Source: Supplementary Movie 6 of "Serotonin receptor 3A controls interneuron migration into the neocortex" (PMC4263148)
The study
The authors ask whether the ionotropic serotonin receptor 5-HT3A, encoded by Htr3a, plays a part in the migration of mouse cortical interneurons that come from the caudal ganglionic eminence (CGE). They use cultures, live slices, knockout mice and grafts.

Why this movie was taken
It is the knockout half of a pair; Supplementary Movie 5 shows GAD65-GFP slices without the knockout. It shows an acute cortical slice from an E17.5 Htr3a-ko; GAD65-GFP mouse embryo. GFP (green) preferentially labels CGE-derived interneurons. Single panel: the red lines bound the cortical plate (CP, top, towards the pia) and the white lines the intermediate zone (IZ, below). White arrowheads point to individual cells chosen by the authors; the end image adds example tracks as white linked circles. Confocal stacks 50 µm thick (3 µm steps) were taken every 10 min; the printed clock runs from 0 to 8 h. Scale bar 50 µm.

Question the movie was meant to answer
How do GFP-labelled interneurons lacking the receptor move over 8 h, and where do cells that start in the IZ go?

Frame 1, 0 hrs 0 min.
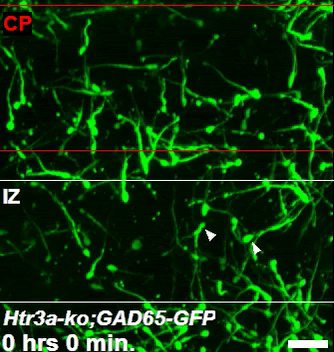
Cortical interneurons born in the caudal ganglionic eminence are migrating through the late embryonic cortex, and this slice catches them spread from below the intermediate zone up into the cortical plate. From other work, such cells travel tangentially along deep and superficial streams, then turn radially into the plate. Each extends a leading process, often branched, that explores the tissue; the centrosome and then the nucleus advance into the chosen branch in jumps, helped by actomyosin contraction behind the nucleus. 5-HT3A is a serotonin-gated cation channel that depolarises these cells and can raise their calcium, so it could link serotonin from raphe axons to motility or to the turn into the plate. Here Htr3a is knocked out, and the test is whether cells starting in the intermediate zone still reach the plate.

GFP shows that the mutant neurons are polarised, with compact somata and long, sometimes forked processes oriented radially, obliquely and tangentially. Many already occupy the plate, so loss of the receptor has not barred all entry, and others crowd below the intermediate zone. The two marked cells lie within the intermediate zone; one has an ovoid soma beside overlapping processes, so its leading process is uncertain. Direction and speed cannot yet be judged.

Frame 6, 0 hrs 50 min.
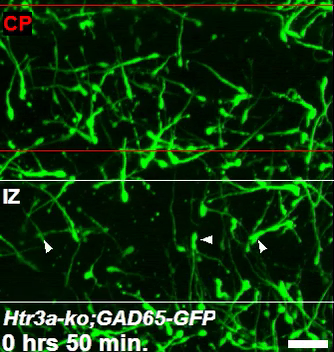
The knockout interneurons are clearly motile, but they are moving in opposing directions. In the plate, a neuron with its leading process pointing at the pia advanced roughly 50 µm along it, so it can still pull its nucleus radially without 5-HT3A. Another cell rose about 55 µm from beneath the intermediate zone and is now well inside it, its soma following a plate-directed process.

Others head deeper: the inner marked cell has shifted some 10–15 µm away from the plate behind processes pointing downward, and a neighbour near the lower border travelled further the same way. The other marked cell moved only a little, its soma stretching into the process that slants toward the plate, which now looks like its leading process; the knotted front of that process also appears to carry a thin branch pointing inward. This probably reflects nucleokinesis in bursts and pauses. A third cell, thin and dim, is now marked.

Motility and radial orientation therefore do not strictly need the receptor; whether entry into the plate is reduced needs longer tracks and the control slice.

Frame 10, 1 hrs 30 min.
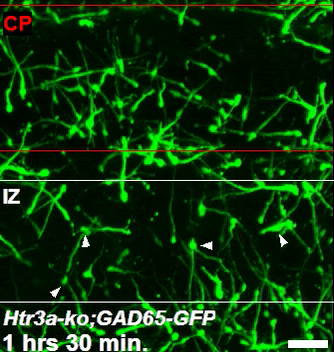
The knockout interneurons are moving in bursts, and their headings still diverge. The dim cell marked earlier moved its soma roughly 35–40 µm tangentially through the intermediate zone from 1:00 to 1:20, then slowed while its leading-process tip sprouted a side branch. A neighbour it passed held still until about 1:10, then slid some 25 µm toward the plate, leaving a thin, beaded trailing process. Such jumps probably reflect nucleokinesis, with actomyosin contraction behind the nucleus, so that machinery appears to work without 5-HT3A.

In the plate, a radial neuron climbed about 50 µm to near the pial edge. The marked cell with the slanting process drew its soma into it, supporting that as its leading process, but travelled mostly sideways. The front of that process lost its first thin inward branch around 1:00 and by 1:30 had sent out another, some 40 µm long, so it is sampling a deeper route. The inner marked cell crept slightly deeper. A newly marked cell low in the intermediate zone points its process plateward but has barely moved.

Any defect may therefore lie in turning into the plate rather than in motility; these few cells cannot settle that.

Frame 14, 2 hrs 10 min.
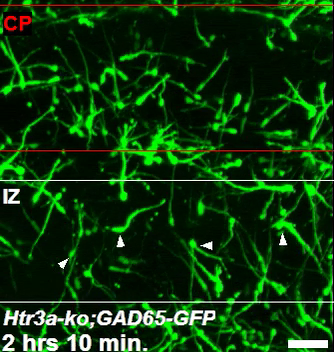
The mutant neurons are now choosing between leading-process branches, and some choose the plate. The dim tangential cell's process tip swings plateward by 1:50 and lengthens, while its soma advances some 40 µm, still mostly sideways. The side branch seen earlier probably became its new leading process. The low marked cell, nearly still before, climbs about 30 µm fairly steadily, and an unmarked cell near the intermediate zone's outer border sends its process beyond it, its soma following about 15–20 µm.

Not all cells commit this way. The marked cell that travelled sideways draws its soma up to the branch point at the front of its leading process, while the branch pointing away from the plate thickens into a stout shaft. That looks like choice of the deeper branch rather than a front-to-rear reversal. The inner marked cell pauses. At the plate's lower edge, a fan of branches grows above a stationary soma, perhaps its own leading process sampling the plate, though overlap is possible.

Plateward turning thus can begin without 5-HT3A; its frequency and persistence remain open.

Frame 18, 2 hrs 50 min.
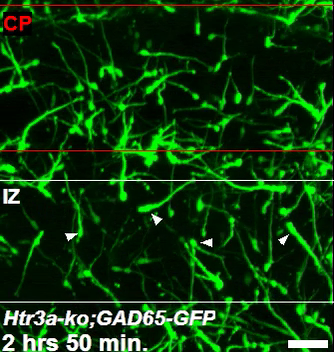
Knockout interneurons are now getting into the plate. A cell just below it drives an oblique process forward, and by 2:50 its soma appears inside the plate's inner edge, so loss of 5-HT3A does not block that crossing. Its soma came in from tissue beside the imaged field, so the layer where it started is unknown.

Two marked cells in the intermediate zone are heading the same way. The dim one now follows its plateward branch diagonally, its soma covering about 45 µm while its tip reaches the zone's outer border. The low one pauses, climbs about 25 µm, mostly between 2:20 and 2:40, then stops; a new branch from its forked tip has grown past the border, probably pioneering the next nuclear jump.

Other cells commit inward. The marked cell that drew its soma to its branch point has now cleared it: the old sideways part is gone, and the soma is continuous with the stout deep branch, so the branch choice looks settled. An unmarked neighbour descends about 50 µm. The inner marked cell still pauses. Exit from the plateward route therefore coexists with entry; their balance needs the control slice.

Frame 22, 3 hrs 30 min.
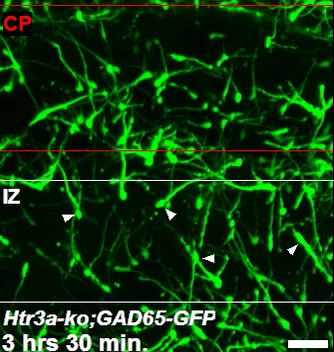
The mutant neurons are splitting into two streams, each carried by abrupt nuclear jumps. The cell that crossed the plate's inner edge draws its soma roughly 35–40 µm along its oblique process, mostly after 3:10, so it is penetrating further without 5-HT3A. The low marked cell resumes its climb in two steps totalling about 25 µm, behind a process that now seems to reach the plate, though overlap with another neuron hides its tip. The dim cell jumps some 15–20 µm, largely sideways, then pauses.

Both inward-oriented marked cells now commit. The one that turned onto its deep branch sends its soma about 20 µm along it after 3:10, as expected once a branch has become the sole leading process. The inner marked cell, long paused, jumps a similar distance deeper between 3:20 and 3:30, and an unmarked neighbour of the low cell descends about 50 µm.

Pausing therefore need not mean immobility. These cells probably still build force for nucleokinesis; what differs between them is which branch or pole leads, and whether receptor loss biases that needs the control.

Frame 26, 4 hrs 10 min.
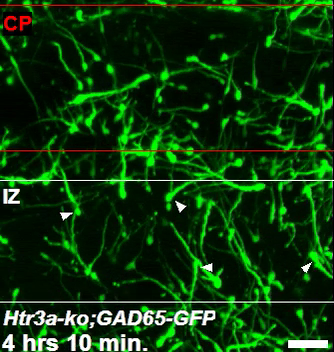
The knockout interneurons keep both streams going, at different paces. The neuron that appears to be the one that crossed the plate's inner edge draws its soma another 50 µm or so along its oblique process, about half of it between 3:40 and 3:50, while the process's far end stays put. This fits nuclear catch-up into an already anchored leading process, so movement inside the plate persists without 5-HT3A. Higher up, two radial cells climb about 20–25 µm toward the pia.

In the intermediate zone, the dim marked cell advances some 15 µm along its arched plateward process, while the low one stalls despite its long process. The marked cell on its deep branch slides about 30 µm deeper, mostly after 3:40, so its turn away from the plate is holding.

The inner marked cell sinks only 10–12 µm. The stout plateward shaft that crosses its soma lengthens meanwhile, but it runs straight on to a round, stationary neighbour, so it is probably that neuron's leading process growing toward the plate. A cell can thus extend far plateward while its nucleus stays parked.

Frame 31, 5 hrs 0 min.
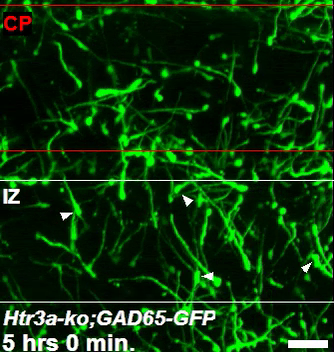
Nuclear jumps continue in both directions among the knockout interneurons. The inner marked cell drops its soma another 15 µm or so, mostly between 4:20 and 4:30, and slips clear of the stout plateward shaft, which stays behind and lines up with its round, nearly stationary neighbour. The two cells, side by side, therefore point their efforts opposite ways.

Plateward travel also persists: an unmarked neuron near the deep border of the intermediate zone draws its soma about 35 µm up an existing process, fairly steadily. The dim marked cell gains some 15 µm by about 4:40, then pauses just inside the outer border. The low marked cell stays stalled, and the marked cell that took its deep branch now pauses too.

Inside the plate, the stout neuron's soma advances about 30 µm while its leading process shortens and sprouts a thin tip branch, probably sampling its next route. Entry and deeper travel still coexist without 5-HT3A.

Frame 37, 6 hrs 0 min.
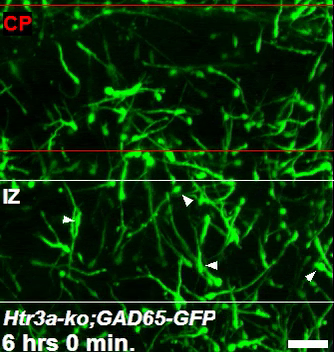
The knockout interneurons are changing direction near the outer border, and long pauses prove reversible. The dim marked cell, just inside the border, loses its plateward process between about 5:20 and 5:50 and its soma rounds up. Meanwhile a thin process now joins its inner side and extends away from the plate, although it runs partly along another neuron's process. In other work, migrating interneurons invert polarity this way, a trailing process becoming the new leading one as the old one retracts (PMC4396449).

The low marked cell holds its place until about 5:40, then begins to slip inward, some 10 µm by 6:00, as a second neuron that climbed about 20 µm from below lies beside it. The inner marked cell does the opposite: still until roughly 5:20, it draws its soma 12–14 µm up a plateward process, mostly near the end. The cell on its deep branch slips about 10 µm, mostly by 5:10, then pauses.

An unmarked neighbour climbs about 30 µm toward a knot of branches, another slides obliquely plateward behind a forking front, and at the deep border a neuron extends a long process sideways. In the plate, a radial neuron climbs about 25 µm. Nuclear movement persists without 5-HT3A, but its direction is unstable.

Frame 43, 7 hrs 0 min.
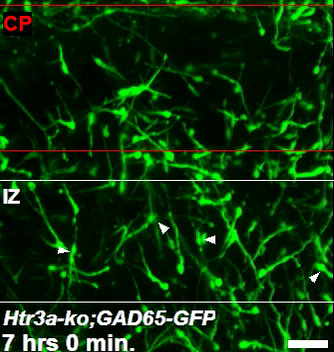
The mutant neurons remain motile, but a plateward heading can be abandoned at the threshold of the plate. After 6:10 the dim marked cell's soma follows its new inward process, and by 6:50 it has withdrawn about 45 µm obliquely. The inward process grew and the plateward one vanished before the nucleus moved, which fits repolarisation; the centrosome probably shifted to the inward side first. The low marked cell also falls back, about 35–40 µm and mostly by 6:30, parting from the second neuron, which keeps its place with a plateward process.

The inner marked cell counters this, climbing in two steps totalling about 30 µm, although another neuron meets it near the end. An unmarked club-shaped neuron rises about 35 µm, and the deep-border neuron travels some 70 µm sideways and plateward along its long process, supporting that process as its own. The marked cell on the deep branch stays put.

In the plate, the stout neuron grows a pia-directed branch as its soma advances, while another neuron, its soma still, extends a straight process inward that crosses the plate's lower edge by 7:00. Without 5-HT3A, reaching the border does not guarantee entry; whether reversals are unusual needs the control.

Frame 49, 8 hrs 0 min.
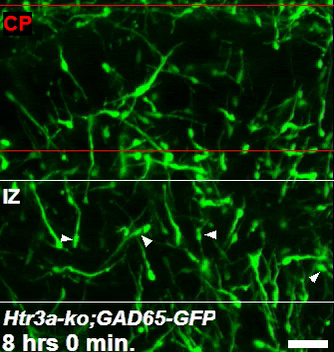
The knockout interneurons end the recording still motile, yet all four marked cells remain in the intermediate zone. The dim cell moves about 15 µm further inward after 7:20, so its reversal persists. The low cell halts its retreat and after 7:40 climbs back some 12–15 µm; the inner one creeps about 5 µm plateward, and the one on its deep branch pauses.

An unmarked cell does leave the zone. A neuron parked at the outer border, with its process already spanning toward the plate, draws its soma about 20 µm along it by 7:40 and clears the border, dimming as it goes, though it stays short of the plate. A club-shaped neuron rises about 30 µm, the sideways traveller advances about 35 µm, and another soma slides some 30 µm deeper.

In the plate, the stout neuron's pia-directed branch lengthens while a side branch disappears, and its soma elongates into the survivor. Nearby, the inward process of the stationary plate neuron grows another 50 µm and reaches the intermediate zone, so plate cells may also be exploring a way back.

Nuclear movement and branch choice thus work without 5-HT3A; what often fails here is sustained plateward progress. Because the authors chose the marked cells, attributing that to receptor loss needs the control slice.

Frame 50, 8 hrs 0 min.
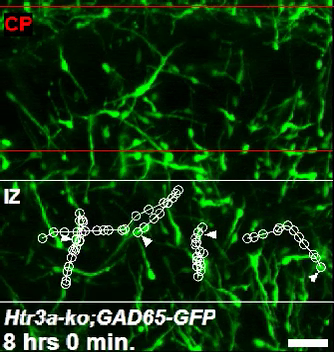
No new time passes: the somata hold their 8:00 positions, and the authors' tracks summarise the chosen knockout interneurons. All four paths stay within the intermediate zone, so these cells lack net progress rather than motility. The dim cell covers roughly 260 µm, first tangentially, then obliquely to within about 12 µm of the outer border, before turning back; it finishes only about 8 µm nearer the plate. The cell that took its deep branch goes sideways and about 15 µm plateward, then turns and runs some 50 µm deeper.

The two radial tracks double back on themselves. The low cell's spans about 90 µm, and the cell ends well below its highest point, about 60 µm plateward of its start. The inner cell's spans about 60 µm, down and then up, and it ends close to where it began.

Nuclear propulsion therefore persists in these cells while directional commitment falters, perhaps through lost serotonin-evoked depolarisation or calcium entry. The control slice must show whether receptor loss causes this.

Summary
Interneurons migrate by extending branched leading processes, then moving the soma and nucleus into one of them. Without 5-HT3A, GFP-labelled neurons still do this in pauses and jumps. By 2:50 one cell had entered the cortical plate from just below it, and it travelled on inside until 8:00; it came from beside the field, so its starting layer is unknown.

All four marked cells in the intermediate zone kept moving and changed heading. The dim one moved tangentially, followed a plateward branch, reached the outer border, lost its plateward process around 5:20–5:50, extended an inward one and withdrew along it after 6:10. Another went sideways, then took an inward branch of its leading process and moved deeper from about 3:10; this is branch choice, not reversal. The low cell climbed about 90 µm by roughly 3:40, stalled, slipped back some 45 µm between 5:40 and 6:50, and regained about 15 µm. The inner cell sank about 60 µm by 4:30 and climbed nearly all the way back after 5:20. Lost serotonin-evoked depolarisation or calcium entry could contribute (5-HT3A passes calcium, PMC3686152), but that is a guess.

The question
The movie answers this partly. Interneurons lacking the receptor move in bursts, radially, obliquely and tangentially. All four marked cells are still in the intermediate zone at 8:00, where the track overlay shows it best. Net displacement along the radial axis is roughly 60 µm toward the plate for the low cell, near zero for the dim and inner cells, and about 35 µm deeper for the one that turned. The frames at 4:10, 6:00 and 8:00 show the changes of heading. One unmarked cell, parked at the outer border, leaves the zone between 6:50 and 7:40 but stays short of the plate. In the paired control movie, three of the four marked cells that start in the intermediate zone enter the plate. That contrast fits a role for the receptor in plate entry, and other work describes it as required for correct migration of these cells (PMC5068808). Both sets were chosen by the authors, so neither movie gives an entry rate.

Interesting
1. The dim cell loses its plateward process and extends an inward one before its nucleus moves. The border may be a decision point where polarity can invert. The order is clear, although the inward process partly overlaps another neuron; the mechanism is a guess. Centrosome and calcium imaging in both genotypes would test it.

2. One unmarked neuron keeps its soma almost fixed at the outer border for about 6 h 40 min while its process spans toward the plate, then advances some 25 µm in under an hour. Process extension may be uncoupled from nuclear movement there, so a stalled cell need not have failed. It dims as it moves, and ownership of the branches at the plate's lower edge is uncertain. Sparse labelling and myosin II imaging would help.

3. Inside the plate, behaviour differs between cells: one neuron keeps advancing and makes a pia-directed branch that outlasts a side branch, while another holds its soma still and from 6:00 grows a straight process inward, roughly 90 µm in two hours, back to the intermediate zone. Being in the plate may not fix direction. In other work, Htr3a transcripts rise about fivefold as these cells invade the plate (PMC5068808), so receptor loss might matter there too. Blind tracking by starting layer in control and knockout slices, with receptor re-expression, would test it.

